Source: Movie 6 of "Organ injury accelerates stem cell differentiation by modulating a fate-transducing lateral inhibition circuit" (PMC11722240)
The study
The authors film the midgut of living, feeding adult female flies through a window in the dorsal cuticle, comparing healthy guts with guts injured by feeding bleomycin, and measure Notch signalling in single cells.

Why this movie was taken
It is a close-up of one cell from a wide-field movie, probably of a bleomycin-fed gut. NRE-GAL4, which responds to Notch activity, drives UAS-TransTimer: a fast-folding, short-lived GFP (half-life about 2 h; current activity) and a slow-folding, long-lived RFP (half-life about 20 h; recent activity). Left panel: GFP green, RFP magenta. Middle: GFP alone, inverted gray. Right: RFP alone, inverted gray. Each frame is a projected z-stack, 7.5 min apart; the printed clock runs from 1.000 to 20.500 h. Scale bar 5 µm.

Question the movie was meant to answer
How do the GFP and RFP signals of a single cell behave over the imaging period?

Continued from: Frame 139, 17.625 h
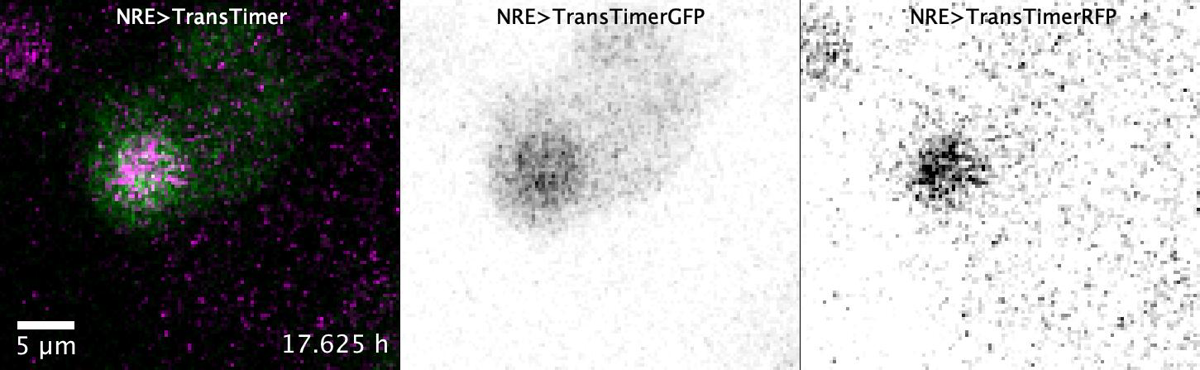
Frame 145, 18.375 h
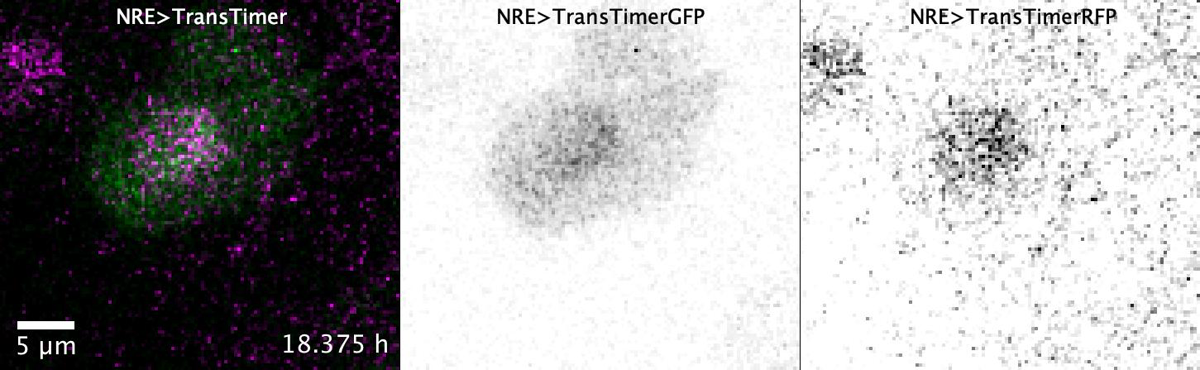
The cell carries its dense core, most likely the nucleus, about 4-5 µm inward from its broad end, almost all of it after 17.875 h. GFP and RFP move together while the outer edge stays put and dimmer GFP-bearing cytoplasm fills the space behind. The RFP-bearing neighbour does not shift with them, so gut drift is not enough. A nucleus recentring as the cell spreads is probable, though tilting could shift its projection.

RFP over the core also spreads, from roughly 6-7 to 8 µm, and thins. Its 20 h half-life allows only about 3% loss, so the paling must come largely from nuclear enlargement, flattening or depth. That same dilution affects GFP: this interval neither confirms nor reverses the probable fall in Notch output, even though stopped synthesis would cost about 23%.

Early enterocyte growth remains plausible. However, a pale cleft now partly sets off the far upper lobe, keeping an overlapping neighbour possible and the cell's true size uncertain.

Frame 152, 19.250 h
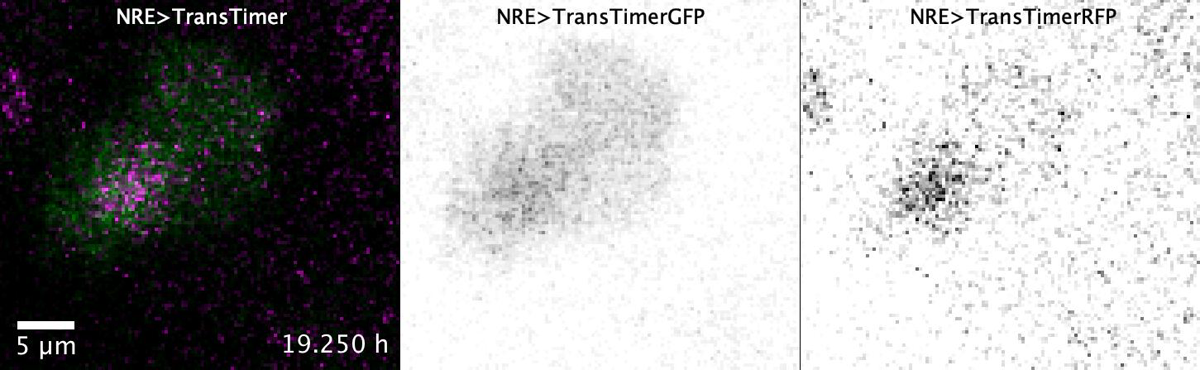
The cell's two reporters now dim together while it remains a large, two-lobed shape. GFP over the core loses about a fifth, mostly by 18.9 h, and RFP about a seventh within its noise. Such nearly parallel fading is what thinning, a larger nucleus or a depth shift would give, so this interval adds little to the case for falling Notch output. A complete stop would have cost about 26% on top of any dilution, so at least some GFP synthesis probably continues.

The core jumps about 4 µm after 19.125 h, but the whole cell and the RFP-bearing neighbour shift the same way, so this is mostly gut movement. The core ends slightly nearer the broad end and looks narrower at 19.25 h, about 6-7 instead of 8 µm. A single frame taken just after the jump is weak evidence that the nucleus has shrunk.

The cleft fades as GFP joins the far lobe to the body, favouring one spreading cell. Faint RFP also appears in that lobe, however, so an overlapping neighbour, and therefore uncertain enterocyte growth, is not excluded.

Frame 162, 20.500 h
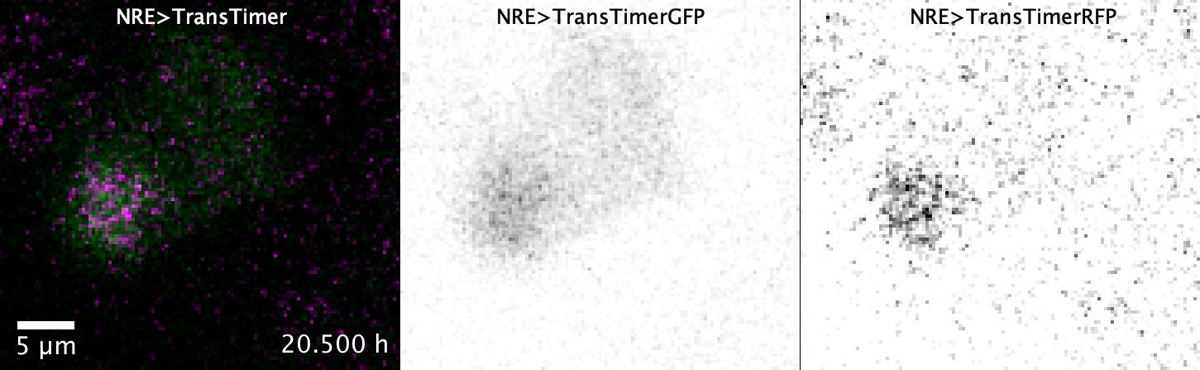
The cell ends the recording with low but persistent current reporter over a clear record of past Notch activity. GFP over the core stays level within its noise, and the whole cell loses only about a tenth, whereas stopped synthesis would cost about 35%. Partial Notch output is therefore likelier than a complete stop, although the core's rounding could concentrate GFP and hide some loss. RFP over the core also holds, at about half its level of the middle hours.

The core rounds up by 19.5 h to about 7-8 µm and settles near the broad end. Its narrowing at 19.25 h was therefore transient, and modest nuclear enlargement since 15 h is plausible again. The far lobe pales and shows no clear RFP or core of its own, which weakens the neighbour reading without excluding it.

Overall, GFP appears first and RFP nearly two hours later. GFP over the nucleus then fades from about 13 h, ahead of RFP, which holds until about 16 h before dimming more slowly, without visible division. RFP's late loss, roughly half over the core, is more than its 20 h half-life allows, so spreading or depth contributes to both declines. The sequence suits an enteroblast beginning to mature, but enterocyte fate is not shown.

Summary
After damage, here almost certainly bleomycin, the fly midgut replaces lost enterocytes from stem cell daughters; in other work, sustained Notch activity commits such daughters as enteroblasts. At 1.0 h the followed cell has almost no reporter, so little recent Notch history. GFP becomes recognisable by 1.25 h and RFP by about 3 h, as slow maturation predicts after a fresh onset. GFP climbs to a plateau by about 10 h, which requires hours of continued synthesis and so prolonged Notch activity, and RFP accumulates with it until about 11 h. Meanwhile the small cell reshapes, from a spindle with changing arms at 7.6-9.4 h to an oval by 12.5 h, then widens from 13 h and puts out a new lobe from 15.5 h. GFP over its nucleus, where nuclear-targeted TransTimer concentrates, fades gradually from about 13 h, while RFP there holds until about 16 h and then also dims. Notch output probably falls without clearly stopping. The cell's doubled image at 3.75 h is gut movement, not division; it never visibly divides, and enterocyte fate is not shown.

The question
GFP rises from near background to a plateau (1.0-10 h), holds over the whole cell until about 14 h, then falls to roughly half by 20.5 h; over the nucleus it falls from about 13 h to about a quarter of its displayed maximum. RFP becomes detectable nearly two hours after GFP, more than doubles between 7 and 11 h, stays level until about 16.5 h, then loses about a third over the whole cell. Both signals therefore go up and down, GFP earlier and further, so the balance shifts from GFP toward RFP over the nucleus, mostly between 13 and 18 h. The movie answers clearly for the order of events, but only partly for amounts: GFP is saturated over the nucleus from about 7 to 13 h. RFP's late loss exceeds what its 20 h half-life allows, so spreading or depth contributes to both declines. One cell cannot show what is typical.

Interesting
1. The nucleus enlarges. The width of the RFP core at half height goes from about 4 µm at 7-9 h to 5 µm at 10-15 h and 6 µm at the end. Endoreplication, which occurs in enteroblasts and newborn enterocytes after damage (PMC5436070), could explain it. Confidence is low to moderate, because flattening would look similar. A DNA measurement and a membrane label would separate these.

2. RFP stops accumulating by about 11-12 h, before GFP visibly falls. Because RFP is lost so slowly, steady synthesis should have kept adding to it, so Notch output may have peaked earlier than the saturated GFP suggests. Confidence is low to moderate, since some RFP is saturated too and thinning could mask a gain. Unsaturated, summed 3D intensities across many cells would test it.

3. The cell begins to broaden at about 13 h, when GFP over the nucleus starts to fade. Declining Notch output might accompany a move from probing progenitor to maturing epithelial cell, or spreading might partly dilute GFP. I am fairly sure of the shape change and unsure of the link. Clamping Notch on or off would test it.

4. GFP persists more than seven hours after fading begins; an abrupt synthesis stop would leave less than a tenth. Residual Notch activity or lingering GAL4 could sustain it. Acute Notch inhibition in imaged flies would give the true shut-off curve.

